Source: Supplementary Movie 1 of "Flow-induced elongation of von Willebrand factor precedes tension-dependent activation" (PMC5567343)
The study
The authors attach purified recombinant human VWF, a very long chain-like blood protein, to the wall of a microfluidic channel and image single molecules by TIRF microscopy to test how fluid flow affects their shape and their binding to the platelet receptor GPIbα. There are no cells.

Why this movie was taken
It is part of the basic description of VWF in flow, filmed in one colour. VWF carries biotin, which holds it to streptavidin on the wall, and Alexa Fluor 488 (white spots on black), whose brightness reports the amount of VWF. Flow is switched on and off in cycles, with reversal of direction, at wall shear stresses between 20 and 1280 dyn/cm². The shear stress and a time in seconds are printed top left; the printed time appears to restart during the movie. One 10 ms exposure per second, 90 frames. Scale bar 5 µm.

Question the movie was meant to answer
Does the shape of single tethered VWF molecules change with flow, and how does any change depend on shear stress, flow direction and stopping the flow?

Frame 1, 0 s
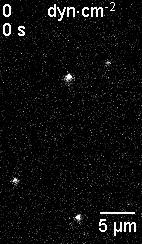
Von Willebrand factor (VWF) is a plasma protein built as a chain of disulfide-linked dimers, in variable numbers, so single molecules differ greatly in length. Each monomer carries an A1 domain, the site that binds GPIbα on platelets. From other work, VWF in still fluid is known to collapse into a loose, irregular coil held by weak contacts between its own segments, and it binds platelets poorly; strong flow, as at a bleeding arteriole, makes it competent to catch them. Here biotin on the chain grips streptavidin on the wall at one or a few points, so drag can pull on the free parts while the anchor resists, with tension highest near the anchor. The experiment asks whether that pull opens the coil, at what stress, in which direction, and whether the chain recoils when drag stops.

At zero shear stress the molecules are at rest. Four VWF molecules appear as separate, compact spots about 1 µm across, with no extended tail, as expected of coils whose true size is blurred by the optical limit. Their Alexa 488 brightness differs severalfold, probably because the brightest, in the upper half, contains many more monomers than the faint one nearby, though more than one molecule per spot cannot be excluded.

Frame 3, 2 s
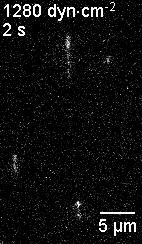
Flow at 1280 dyn/cm² pulls the tethered VWF coils open into threads within the single second between frames; at 1 s, still at zero stress, they were compact. The brightest molecule now spans about 6 µm, two others roughly 2.5 to 4 µm, and the faint one barely 1 µm. The brightest opening furthest and the faintest least fits the idea that brighter molecules hold more monomers, but the two intermediate ones go against it: the lowest is the brighter of the pair yet the shorter. It may be held nearer its middle, or at two points, so that less chain is free to extend.

All lengthen the same way, and the longest thread's trailing end stays where its coil sat, so this molecule stretched from an anchor rather than sliding along the wall. Its Alexa 488 signal is thin near that anchor and dense toward the free end. Tension sums the drag on everything downstream, so the chain near the anchor is probably pulled nearly straight while the free end stays loosely coiled. Elongation should expose more A1 domains, but GPIbα binding is not tested here.

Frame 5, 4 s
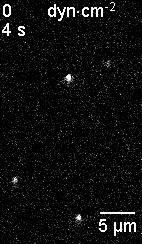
The VWF molecules recoil as soon as drag is removed: all four held a similar stretch through 3 s at 1280 dyn/cm², then are compact spots about 1 µm across at 4 s with flow off. The collapse takes less than the one second between frames. Thermal motion favours the many crumpled shapes of a flexible chain, so tension vanishing is enough to drive it, probably helped by weak contacts re-forming between segments.

The longest molecule gathers at the upstream end of its former thread, confirming that its anchor held and that the stretch was elastic. Its Alexa 488 signal, spread thinly before, is concentrated again, so there is no sign of major chain loss. The molecule at the left recoils to a point about 1 µm upstream of its visible thread, so a taut segment near its anchor was probably too dim to see, and its length was underestimated.

Such recoil could hide A1 again when flow stops, though binding is untested here.

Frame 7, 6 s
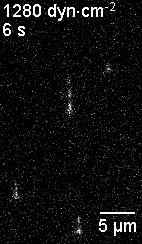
The VWF molecules stay coiled while drag is absent, through 5 s, then reopen within one frame interval when flow at 1280 dyn/cm² returns, but on the opposite side of their resting sites. The flow has reversed, and each chain has swung around its anchor to trail the new way. A flexible chain on a tether should do this, because drag along it matters rather than the direction from which it comes.

The brightest again reaches nearly 6 µm and the lowest about 2.9 µm, close to their first-pull lengths, so a second or so of rest and a reversal leave no obvious obstacle to reopening. Contacts formed in the coil are probably weak, and the same anchors still hold. The left chain reaches only about 2.7 µm against nearly 4 µm before, so part of it may have stayed folded, or its far end is too dim to see.

The faint molecule shows no clear thread, but its signal shifts roughly 0.7 µm downstream, so it probably swings or stretches on its tether too, near the optical limit.

The longest chain's Alexa 488 signal is again sparse near the anchor and densest toward the free end, now on the other side, as expected if tension falls along the chain away from the anchor. Its patchiness could reflect partly coiled segments, but a single 10 ms exposure is too noisy to tell.

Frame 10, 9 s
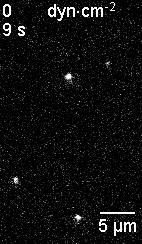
The VWF molecules complete a second full stretch-and-recoil cycle. They stay extended through 7 s at 1280 dyn/cm², then all have collapsed by 8 s, when flow is off, and remain compact at 9 s. The thread-to-coil change again fits within one second, so a repeat pull, this time from the opposite side, has not visibly slowed it or left the chains permanently lengthened.

The longest chain regathers at the upstream end of its thread, which is the same resting site as before, so its anchor has now survived loading from both sides. The faint molecule also moves back about 0.7 µm upstream, which supports the earlier reading that flow displaces it on a tether.

While stretched, the longest chain kept a length near 6 µm, but its denser patches differed between 6 and 7 s. They are therefore probably passing fluctuations, or photon noise, rather than fixed folded segments. The left chain stayed near 2.8 µm in both exposures, so its shorter reach in this pull was not a single-frame accident.

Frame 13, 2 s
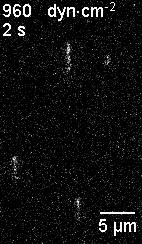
The VWF molecules stay coiled through the rest at the clock restart, then open again within one second when flow resumes at the lower stress of 960 dyn/cm². The brightest reaches about 5 µm from its resting site, against nearly 6 µm before. The two intermediate chains extend about 3 to 3.5 µm. A quarter less stress thus costs little length, probably because chains already pulled nearly taut stiffen steeply, though dim ends make small differences uncertain. The left chain has regained most of the length it lacked in the previous pull, so whatever held it short then was temporary.

The flow has reversed again, back to the direction of the first pull, and every chain has swung with it around its anchor.

Alexa 488 signal is densest at the free end in all three threads, supporting tension that falls away from the anchor. The faint molecule only shifts about 0.5 µm the same way, as expected of a short chain.

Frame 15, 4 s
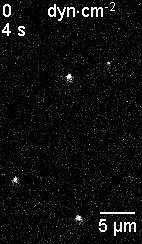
The VWF molecules recoil from 960 dyn/cm² just as they did from the stronger pulls: all four stay stretched through 3 s and are compact spots at 4 s, with flow off. The longest chain regathers at the upstream end of its thread, at the site it has returned to after every earlier pull, so the same anchor still holds.

Before flow stopped, the longest chain reached about 5.6 µm from its anchor at 3 s, up from 5 µm at 2 s. That fluctuation is as large as the difference from its reach at 1280 dyn/cm², so any shortening at the lower stress is small. The chain is probably near full extension at both stresses. Its Alexa 488 signal was also patchy at 3 s, without clear crowding at the free end, so this exposure does not support the tension gradient.

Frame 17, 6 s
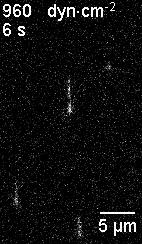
The VWF molecules stay coiled through 5 s without drag, then reopen within one second when flow at 960 dyn/cm² returns. The brightest chain reaches about 5.5 µm from its resting site, the left one about 4 µm and the lowest almost 3 µm. All keep their upstream ends near their coils, so the anchors have held again.

The flow has reversed once more, so the two pulls at 960 dyn/cm² come from opposite sides, as the two at 1280 did. Similar reach both ways fits a flexible chain pivoting on its tether, with no preferred direction. The left chain matters here: it was short in the second 1280 pull, which came from this same side, yet now opens fully, so that shortfall was not a fixed limit in this direction.

Alexa 488 signal is again densest at the free end of the longest and left chains, supporting lower tension there, but the lowest chain is merely patchy. The faint molecule only shifts about 0.5 µm downstream.

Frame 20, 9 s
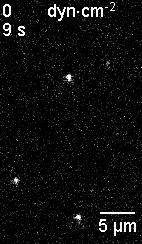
The VWF molecules finish their fourth stretch-and-recoil cycle, the second at 960 dyn/cm², and nothing suggests fatigue. All stay extended through 7 s, the longest still reaching about 5.5 µm, then are compact by 8 s with flow off and remain so at 9 s. Recoil again fits within one second, and each of the three brighter chains regathers at the upstream end of its thread, so the anchors have now held against two pulls from each side. The faint molecule moves back about 0.5 µm.

The left chain is informative: at 7 s only its free end shows clearly, yet it recoils to a point about 3 µm upstream. A taut, sparsely labelled stretch must have linked the two, which supports tension being highest near the anchor. The longest chain was more evenly patchy in that exposure.

The coils look nearly as bright as after earlier stretches, so repeated pulling has not visibly broken off chain, and bleaching is slight so far.

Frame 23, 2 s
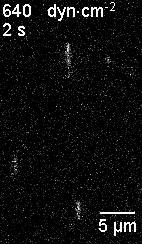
The VWF molecules stay coiled through the rest after the clock restart, then open within one second at 640 dyn/cm², half the first stress. The brightest reaches about 5 µm from its resting site, the left chain about 3.7 µm and the lowest about 2.5 µm. Halving the drag has cost the longest chain perhaps 10 to 15% of its length, close to its frame-to-frame variation. These chains probably remain on the stiff part of their force-extension curve, where most slack is already out, so the stress that first opens the coil must lie lower.

The pull has apparently reversed again, opposite to the last stretch, and each chain has pivoted around its anchor. The faint molecule shifts about 0.6 µm the same way.

The longest chain's Alexa 488 signal is sparse over the third nearest its anchor and denser beyond, and the left chain is nearly invisible next to its anchor. Both support tension falling toward the free end; the lowest chain is too evenly patchy to tell.

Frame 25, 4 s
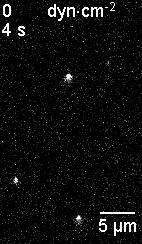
The VWF molecules recoil from the 640 dyn/cm² pull as completely as from the stronger ones: the three brighter chains are still threads at 3 s and compact coils at 4 s, with flow off. Collapse again fits within one second, so any dependence of recoil speed on the preceding stress is too quick to see here. Each chain regathers at its upstream end, showing that the anchors held and the stretch was elastic.

Up to 3 s the longest chain kept a reach of nearly 5 µm, so the stretch looks like a steady balance between drag and chain elasticity rather than slow creep. Its Alexa 488 signal almost vanished over the third nearest the anchor, as it had thinned at 2 s, while the free end was denser and slightly broader. That repeat supports a taut base and a looser, fluctuating end, though photon noise contributes.

The faint molecule returns only about 0.4 µm, and is too dim to judge its shape.

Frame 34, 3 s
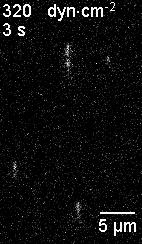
The VWF molecules opened and recoiled in another 640 dyn/cm² pull from the opposite side, rested as coils, and are now held open at only 320 dyn/cm², pulled back the other way. At a quarter of the first stress, the brightest chain still reaches nearly 5 µm from its resting site, the lowest about 2.5 µm and the left about 2.7 µm. The left chain has given up most, from about 3.4 to 3.7 µm at 640, though it is dim enough for an end to be missed. The stress that first opens these coils must therefore lie lower still.

All three chains were shorter at 2 s, the lowest only about 1.6 µm. Lengthening together suggests that weaker drag draws out slack more slowly or that flow was still building, but one frame pair cannot exclude fluctuation.

The longest chain's Alexa 488 signal is still sparse near its anchor, with denser patches at mid-chain and toward the free end, probably where lower tension leaves more slack.

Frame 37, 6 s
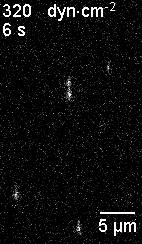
The VWF molecules collapse within one second when the 320 dyn/cm² pull stops, rest as coils through 5 s, and reopen by 6 s with the flow reversed again. The three brighter chains regather at their former upstream ends before opening the other way, so the same anchors hold and the coils recoil fully after this gentler pull too.

The brightest chain now reaches only about 3.4 µm from its resting site, against nearly 5 µm at 3 s, while the left and lowest reach about 3 and 2.4 µm. The longest chain was also short in the first frame of the previous 320 pull, which supports slower opening or flow still building, though fluctuation or a direction difference remains possible.

Its Alexa 488 signal is about as strong in the third nearest the anchor as in the third at the free end, where stronger pulls left the anchor end sparse, so lower tension probably leaves slack even there. The faint molecule shifts about 0.8 µm downstream.

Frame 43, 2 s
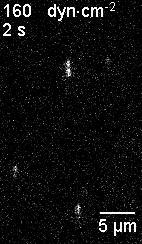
The VWF molecules recoil fully from the 320 dyn/cm² pull, rest as coils, then open only partway at 160 dyn/cm² under another apparent reversal. The brightest chain reaches about 2.5 µm from its resting site, the left and lowest about 2 µm each. An eighth of the first stress thus gives the longest chain less than half its first reach. Drag is probably now low enough for thermal coiling to keep substantial slack, so length depends strongly on stress, although this is the first frame of the pull and it may still lengthen.

The longest chain's Alexa 488 signal supports that: it is strong close to the anchor, where larger pulls left it sparse. The faint molecule shifts only about 0.3 µm, hardly beyond noise.

Before recoil, the longest chain stayed near 3.5 µm through 7 s, which weakens my suggestion of slow opening; fluctuation or unequal reach in the two directions now seems likelier.

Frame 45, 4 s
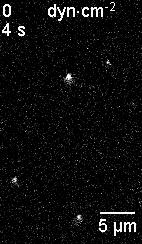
The VWF molecules recoil from the partial 160 dyn/cm² stretch within one second of flow stopping, so even incompletely opened chains close fully when drag vanishes. All four are compact by 4 s, and the three brighter ones regather at their upstream ends, showing that the anchors still hold.

I left open that the chains might keep lengthening in this pull, but at 3 s the longest still reached only about 2.6 µm from its resting site, and the left and lowest about 2 µm or slightly less. The shorter length is therefore probably the balance between weaker drag and thermal coiling, although a two-second pull cannot exclude slow creep.

At 3 s the longest chain's Alexa 488 signal was spread almost evenly, consistent with slack all along it. The lowest chain's signal instead gathered about 1 µm downstream of its anchor, so a taut base with a loosely coiled end probably persists there. The faint molecule moves back about 0.3 µm and looks more concentrated at rest, hinting that it too opens slightly in flow.

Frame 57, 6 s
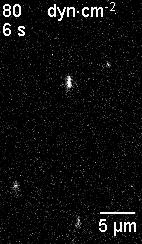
The VWF molecules still open at 80 dyn/cm², a sixteenth of the first stress, but only slightly, because thermal coiling now competes strongly with drag. The brightest chain reaches about 1.5 to 2 µm from its resting site, about a third of its first reach, and the left and lowest roughly 1.3 to 1.5 µm. The faint molecule shifts by only about 0.3 µm, within its noise.

Before this, the chains completed a reversed 160 dyn/cm² pull, with the longest near 2.5 µm, recoiled, then opened the opposite way at 80 by about the same amount as now. Reach is therefore similar in both directions at each of these stresses, which weakens my suggestion that unequal reach explained the shorter 320 stretch; fluctuation remains possible.

The longest chain's Alexa 488 signal stays strong right up to its anchor, so probably even the most tense part keeps slack. All three brighter chains became compact at each stop, so the anchors hold and the coil remains the preferred state without drag.

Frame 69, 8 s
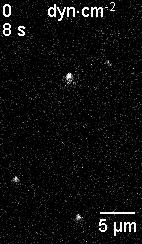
The VWF molecules recoil from the 80 dyn/cm² stretch and rest as coils, and 40 dyn/cm², a thirty-second of the first stress, then barely opens them. In the first 40 pull the three brighter molecules shift only about 0.2 to 0.5 µm from rest, and in the second about as far or slightly further the opposite way. The shift is small but real, since all three follow the reversal and coils at rest wander only about 0.1 µm. None forms a thread. Drag now probably only biases and slightly deforms a coil still dominated by thermal motion, though optical blur could hide modest opening. The faint molecule shows no change beyond noise.

All three are back at their anchor sites at 8 s, so the shift is reversible and the tethers hold. Across the stresses so far reach has fallen gradually, with no sudden collapse at one value. In other work, free VWF is described as unfolding above a threshold shear rate (PMC7589699). In simulations of collapsed chains, tethering brings opening to far lower shear, but over a range that is still narrow (PMC6403890). A tether thus probably explains opening at low stress, while the gradual change suggests that these coils are held together only weakly.

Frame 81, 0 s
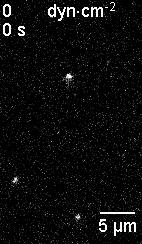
The VWF molecules stay coiled through both 20 dyn/cm² pulls, one sixty-fourth of the first stress. At 2 and 6 s the three brighter coils are as compact as at rest and within about 0.15 µm of their resting sites, no more than they wander between frames without flow, and they do not follow the reversal. Thermal coiling and weak contacts between segments probably now outweigh the drag, although optical blur could hide slight opening. With the small but consistent shifts at 40 dyn/cm², this puts the onset of any visible response between 20 and 40 and of clear stretching nearer 80 for these chains.

From other work, shear rates in large arteries run at about 300 to 800 per second (PMC7589699), which at blood's viscosity is roughly 10 to 30 dyn/cm², so remaining coiled at 20 would help keep A1 from catching platelets in ordinary flow; binding is untested here.

The anchors still hold after the full series. The faint molecule is almost lost in noise at the latest rest, probably through bleaching or photon noise, though loss from the wall cannot be excluded from one frame.

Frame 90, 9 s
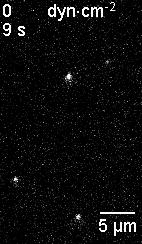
The VWF molecules stay coiled through both pulls at 10 dyn/cm², half the previous stress. At 2, 3 and 6 s the three brighter coils are no longer than at rest and lie within about 0.1 µm of their resting sites, their ordinary wander. Drag is probably too weak to displace thermal coiling measurably, as it was at 20, which supports an onset of visible response between 20 and 40 dyn/cm² for these chains.

The faint molecule reappears at its old site from 2 s and is still there at 9 s, so its near disappearance was photon noise rather than detachment or complete bleaching. The coils have nonetheless dimmed over the whole series, the lowest by about 40%. Bleaching is the likeliest reason, because the strong pulls early on were followed by no single large drop, but loss of some chain cannot be excluded.

All four molecules thus end the series anchored and compact. Stretching graded with stress, reversible and possible in either direction fits a tethered elastic chain. Such a chain could present A1 mainly under strong flow, but its exposure and GPIbα binding are not shown here.

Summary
Each von Willebrand factor (VWF) molecule behaves as a flexible chain anchored to the wall, with drag pulling it open against thermal coiling and probably weak contacts between segments. The printed clock restarts at each new stress. Within each 10 s block, two pulls from opposite sides (2–3 s and 6–7 s) separate rests. At 0 s four molecules are compact coils about 1 µm across. At 1280 dyn/cm² the brightest reaches about 6 µm by 2 s, recoils by 4 s, reopens on the other side of its anchor by 6 s and recoils by 8 s. It still reaches about 5–5.5 µm at 960 and 5 µm at 640, then roughly 3.5–5 µm at 320, 2.5 µm at 160 and 1.5–2 µm at 80. At 40 the coils shift only 0.2–0.6 µm, following the reversal, and at 20 and 10 they show no change beyond ordinary wander. All four end compact at their original sites, though dimmer, probably through bleaching. The anchors therefore survived the series, and the stretch was elastic.

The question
Yes: tethered VWF changes shape with flow, and the movie answers this clearly for three molecules; the faint one mostly just shifts. Extension rises with stress from a first response between 20 and 40 dyn/cm², with clear stretching by 80, and flattens above about 640: the two shorter chains gain almost nothing further and the longest about a fifth. Reversal, in every block from the first, swings the chain to the other side of its anchor with broadly similar reach, as at 2 and 6 s of the 960 block. Exceptions were the left chain in the second 1280 pull and the longest in the second 320 pull, both shorter. Stopping flow restores the coil within one second (4 and 8 s frames). The answer is partial for opening and recoil kinetics, which are faster than the sampling, for population variability, and for GPIbα binding, which was not tested.

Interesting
Tension probably falls along the chain. From 1280 to 640 the third of the longest chain nearest its anchor usually holds only about a fifth of its Alexa 488 signal and the free third about half. Simulated tethered chains likewise carry most tension at the attached end (PMC6403890). A1 exposure might therefore begin near the anchor. In the same study's recording with labelled GPIbα, at 480 dyn/cm² the receptor gathers along the anchor side of the one chain shown and is sparse at its VWF-dense free end. Confidence is fairly high for the gradient, moderate for exposure. Mapping receptor against local chain density in many molecules would test it.

Repeated pulling leaves no visible memory. Chains reopen to similar lengths after a few seconds' rest, suggesting weak, rapidly reversible internal contacts. In the study's faster recording, in thick sucrose buffer, one chain opens within 0.05 s and loses most of its length within about 0.3 s of flow stopping, so recoil here in thinner fluid should be quicker still. Confidence is fairly high at one-second resolution. Fast imaging with varied rest times, and repeated pulls at one stress, could reveal slower steps.

Opening is graded, whereas free VWF is described as unfolding above a threshold shear rate (PMC7589699). Tethering brings opening to far lower shear in simulations, but there it still occurs over a narrow range (PMC6403890), so the gradual response here may instead reflect weak cohesion within the coil. Confidence is moderate, with few molecules, optical blur and a descending stress order. Comparing tethered and free molecules of matched size, with rising and falling stress, would test it.

